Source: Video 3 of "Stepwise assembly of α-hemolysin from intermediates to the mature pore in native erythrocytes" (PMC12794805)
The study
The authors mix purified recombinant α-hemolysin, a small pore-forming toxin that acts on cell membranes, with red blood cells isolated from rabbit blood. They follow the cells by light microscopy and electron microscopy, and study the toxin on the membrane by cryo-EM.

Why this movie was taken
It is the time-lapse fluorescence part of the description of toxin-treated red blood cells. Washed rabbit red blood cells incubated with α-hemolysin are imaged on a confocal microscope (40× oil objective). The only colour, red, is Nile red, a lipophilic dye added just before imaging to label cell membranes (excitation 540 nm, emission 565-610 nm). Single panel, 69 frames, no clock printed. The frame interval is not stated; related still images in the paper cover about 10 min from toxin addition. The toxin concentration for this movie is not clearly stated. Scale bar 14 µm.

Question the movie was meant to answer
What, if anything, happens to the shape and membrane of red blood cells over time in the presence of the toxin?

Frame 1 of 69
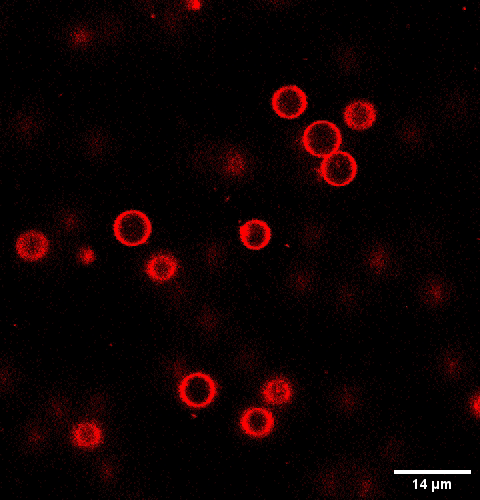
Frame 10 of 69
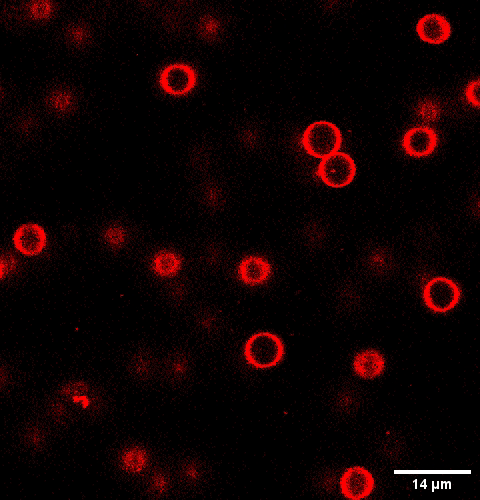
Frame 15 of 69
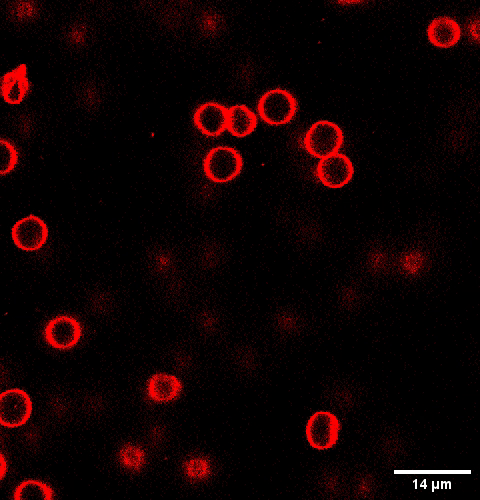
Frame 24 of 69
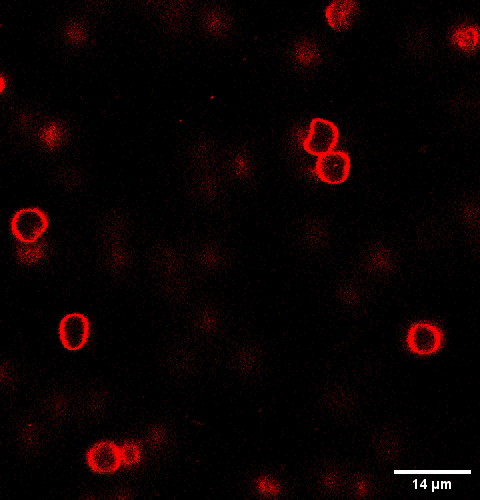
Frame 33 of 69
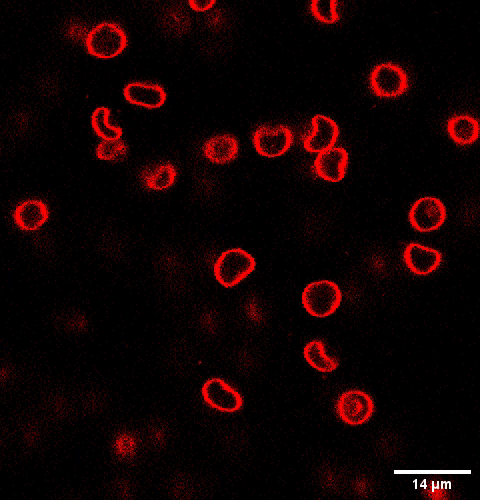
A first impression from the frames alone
A flat lag followed by near-simultaneous onset of buckling across the field. Seen: the pair stays round through about frame 15. The upper cell then flattens and dents by 20, the lower cell and far-left cell flatten by about 23-24, and dented or angular drifters become common from about 14-20. Inference: if cells crossed a pore threshold independently, with uneven toxin binding, onsets should be widely spread. A narrow window suggests a shared clock, such as a common time to exhaust an ion gradient, a cooperative membrane transition, or a change in the medium such as evaporation or slow mixing. These alternatives have very different meanings.

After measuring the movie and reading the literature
Toxin-treated red cells buckle after a lag, unsynchronised
Red blood cells given a pore-forming toxin stay round for roughly a minute and a half of filming and then dent, but two touching cells start about a minute apart, so the movie does not show the cells starting together.

The first reader saw rabbit red cells stay round and then buckle almost together, and suspected a shared clock. What cannot be tested here comes first: there is no untreated red-cell movie, dose, temperature or frame interval, and no drifter could be followed through its onset. Of three resident cells, onset is readable in two. Within those limits the quiet period is real and near-simultaneity is not shown.

Every fifth frame is a duplicate, leaving 55 different images. Matching by eye to Fig. S1D, labelled 0, 2, 5 and 10 min, suggests roughly 8-11 s per image (inference).

The touching pair is flat in area and shape for the first ten frames, and 1 of 46 drifter images is clearly deformed through frame 13. The upper cell leaves its baseline at frame 14, the lower at 23; they pass a fixed deformation at 20 and 30. That is about a minute between cells sharing the same medium. The far-left cell, cited as flattening at 23-24, comes into focus until frame 14, shows only small passing changes, and is not lastingly deformed until 38 or later. Deformed drifter images climb from 1/10 (frames 14-15) to 8/16 (24-28), 16/28 (34-38) and 48/55 (39-45). The fitted 10-90% width is 28 frames, about twice the lag, but its interval is 6 to 36, so a narrow window is not formally excluded.

The early cells are near-spherical rather than discs: flattened cells at random angles would nearly always look deformed. The pair's size suggests swelling beyond normal volume (inference). Buckling would then be gradual deflation after leak or lysis; haemoglobin was not imaged, so that cause and order are untested. In Video 5 one round cell fades while one neighbour stays dark far longer, consistent with individual timing in two cells.

Evidence against my reading: the outline areas of both pair cells break at frames 8-9, so a common start with different rates remains possible, though focus was shifting nearby. A medium change fits poorly with the staggered pair but lacks its control.

The paper already places first damage at 2 min, in some cells first and all cells at the end. Its bulk assay spreads lysis over about 2 to 14 min at 0.1 uM, slower at a tenth of the dose, with stable controls. A related toxin gives a lag explained by swelling to a maximum volume (PMC8778525). Only a per-cell onset distribution remains, which this movie sketches but cannot settle.

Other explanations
1. Common start with different rates: about 25%. For: area hinges at frames 9.0 and 8.0 in 2 of 2 residents; 1 of 46 drifter images deformed before frame 14; population width not excluded from being as small as 6 frames. Against: deformation hinges 9.5 and 18.5; focus near the far-left cell was changing over frames 8-14. Toxin reaching all cells at once gives a shared earliest time without any special switch.

2. Change in the medium (evaporation, mixing, osmolarity): about 10%. For: it would shrink all cells, and no untreated well was filmed. Against: two touching cells in the same medium differ by 7-8 images. Flat bulk controls argue against spontaneous lysis, not against mild shrinkage in the imaging chamber.

3. Sampling and optics (focus drift, orientation, newly arriving cells) as the main cause of the population curve and early area fall: about 12%. For: more in-focus drifters appear later; the far-left cell changes focus. The static-spot focus test was inconclusive. Against: the pair stays sharp and dents in place.

4. Cooperative membrane transition making all cells buckle together: about 3%. Against: staggered, gradual change in the pair.

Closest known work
Nearest: PMC12794805 (source, opened): same movie; already reports round cells first, damage from 2 min in some cells, whole population distorted at the end. Left over: the per-cell onset gap (1 pair) and population spread, neither measured there.

PMC8778525 (opened, selected passages): E. coli HlyA on human red cells. Same: toxin-driven swelling, shape transitions, a lag before haemolysis (significant at about 11 min) explained by cells reaching a maximum volume, with a small population lysing earlier. Different: toxin, species, population volume measurements, no per-cell buckling onset in the passages read.

PMC5666378 (opened, selected passages): S. aureus Hla on rabbit red cells; discusses 1-2 pores per cell and colloid-osmotic swelling. Different: bulk haemolysis in the passages read, no imaging of shape onset.

PMC3705273 (abstract only): E. coli HlyA shrinks human red cells before swelling and lysis; here cells are round from frame 1, a poor fit.

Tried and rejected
Filled-threshold outlines merged touching cells and called 16-32% of early round cells non-round; rejected. Lumen segmentation was biased by wall brightness: it gave an apparent early decline of area in the upper cell and low aspect ratios for round cells; rejected for onset. Membrane ridge tracing gave a clean baseline and was used, but fails for outlines with deep dents, so late areas are not relied on. The static-spot focus test was inconclusive because drifters crossed most spots. Automatic tracking in Videos 4 and 6 mostly merged cells. Single drifters could not be followed between images. Literature searches returned no per-cell onset study for this toxin; they match titles and abstracts only, so absence is weak.

